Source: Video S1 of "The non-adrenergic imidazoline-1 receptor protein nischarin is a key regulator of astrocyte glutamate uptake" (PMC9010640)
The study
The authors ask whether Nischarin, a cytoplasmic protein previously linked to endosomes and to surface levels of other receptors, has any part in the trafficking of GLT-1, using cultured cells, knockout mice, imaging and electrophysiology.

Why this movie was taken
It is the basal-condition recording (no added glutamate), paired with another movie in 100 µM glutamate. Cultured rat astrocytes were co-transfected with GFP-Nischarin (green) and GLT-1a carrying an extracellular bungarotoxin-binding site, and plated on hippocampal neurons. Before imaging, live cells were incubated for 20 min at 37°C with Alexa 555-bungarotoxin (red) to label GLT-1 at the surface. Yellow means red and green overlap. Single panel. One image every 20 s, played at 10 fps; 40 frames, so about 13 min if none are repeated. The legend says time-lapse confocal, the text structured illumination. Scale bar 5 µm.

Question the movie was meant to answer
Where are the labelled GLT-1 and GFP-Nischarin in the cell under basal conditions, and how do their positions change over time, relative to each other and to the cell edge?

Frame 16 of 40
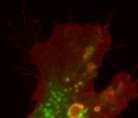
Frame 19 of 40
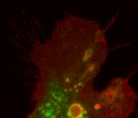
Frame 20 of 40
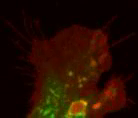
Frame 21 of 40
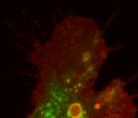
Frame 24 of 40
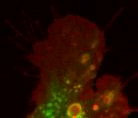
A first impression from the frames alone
A streak from the lower flank spot occupies the track where a row of separate puncta later appears. The lower flank patch extends a thin streak toward the inner puncta in about frames 16-25. From about frame 31-33 to the end, a row of small puncta carrying both signals lies along nearly the same arc and joins the flank spot to the older cluster. The earlier notes describe the streak but not this row. Inference: an endosomal tubule may have broken into carriers, so the older small puncta could be products of earlier rounds of the same process. Alternatively, separate vesicles moved onto a shared cytoskeletal track, or a membrane fold flattened and exposed puncta below it.

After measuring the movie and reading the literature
A streak fades; dots form beside it
In one astrocyte a thin streak reaching inward from a bright spot faded, and two small dots then appeared about 1.4 micrometres to its side, so the sequence does not show the streak breaking into dots, though how the dots formed is unknown.

The tests that would settle this could not be run: there is no depth information, no tubule marker and no image between 20 s steps. One test of my own earlier idea came out against it. What follows is one event in one cell.

The first reader saw a thin streak run inward from a bright flank spot, and later a row of puncta on nearly the same arc, and suggested that an endosomal tubule had broken into carriers. Both structures exist. The streak exceeds background in 8 of 9 usable frames in red and 9 of 9 in green between frames 16 and 25; the row position does so in 10 of 10 frames in both colours from frame 31 to 40 near the first punctum. The row is really two new puncta between the flank spot and an older cluster.

They do not share a track. Measured across it, they lie 5.7-6.0 pixels apart, about 1.4 µm, while the flank spot moved only about 1-3 pixels. Near the first punctum both crests exceed background together in 5 of 9 frames in red and 4 of 9 in green; closer to the second punctum they do so in at most 1 of 9. At frame 26 the streak drops out and the outer position brightens with no position seen between. That signal is mostly red at first, and green catches up over four to five minutes.

Several results go the other way. The second punctum has no clear red forerunner, its red signal is interrupted at frame 29, and the streak's loss and the row's rise fall in the same step. A fast sideways swing, or vesicles arriving from elsewhere, remain possible. In my first version I suggested that contact with the neighbouring lobe set off the row. The cleft does close then, but frame-to-frame changes in cleft and row are unrelated (r=-0.04), so I withdraw it.

I put about 45% on puncta arising beside the streak, and 20% on the first reader's reading. Short rows of puncta are common in both movies, which makes one alignment weak evidence.

The paper reports surface GLT-1 entering Nischarin vesicles, with a glutamate example in Fig. 3C, but not this streak or row. Tubules on macropinosomes and vesiculating recycling tubules are known in other cells. The value here is mostly cautionary: two neighbours seen in turn can look like parent and product.

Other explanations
1. The streak gave rise to the row (first reader), about 20%. For: streak loss and row gain in the same step; both lie by the same flank spot. Against: offset, coexistence near the first punctum, red-first signal. A sideways swing within 20 s is not excluded. Integrated signal at sampled points was higher in the row (red 403 against 305, green 378 against 203), which does not show transfer, but the points are not the whole streak.
2. Separate vesicles came from elsewhere, about 20%. For: before frame 29 the nearest peak wanders, e.g. (91,77) to (86,81), and (84,83) is not the local maximum until frame 36 in the tracking. Against: no entry path is resolved, and (88,79) stays within ~1 px from frame 29.
3. Flattening or focus change exposed puncta, about 13%. For: weak earlier crest, moving edge. Against: steady mean intensity. No z data.
4. Compression or splice artefact, about 2%: both channels, ten consecutive frames.

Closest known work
Nearest to the first reader's reading: PMC8325962 (opened), recycling tubules on PtdIns3P-positive macropinosomes in RPE-1 cells; differs in cell and cargo, and here no scission or tubule marker.
PMC9010640 (source, opened): same cells and labels, same red-to-yellow step; no streak or row.
PMC4214196 (opened, abstract passages): tubular recycling endosomes vesiculate with EHD1 and GRAF1.
PMC9630563 (opened, review passages): macropinosomes break into tubules and vesicles.
PMC8355319 (opened, passages): ruffle collisions form macropinosomes in macrophages; my contact idea resembled this but is not supported here.
PMC4915597 (opened, passages): GLT-1 surface diffusion in astrocytes.
PMC8203412 (abstract only): premacropinosomes becoming Rab10 tubules.
Left as new: only that a streak and puncta of GLT-1 with Nischarin lay side by side in one astrocyte.

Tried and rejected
Streak and row on one track: rejected. Lobe contact as trigger: level correlation -0.66, strongest (-0.78) at an offset of -2 frames, where row red leads the cleft area, and change correlation -0.04; dropped. Fixed-position amplitudes: contaminated by the flank spot. Drawn-arc kymographs: path-dependent. Row as unusual: three-in-a-line puncta are common. Not possible here: z position, tubule or PI3P markers, 1-2 s imaging.

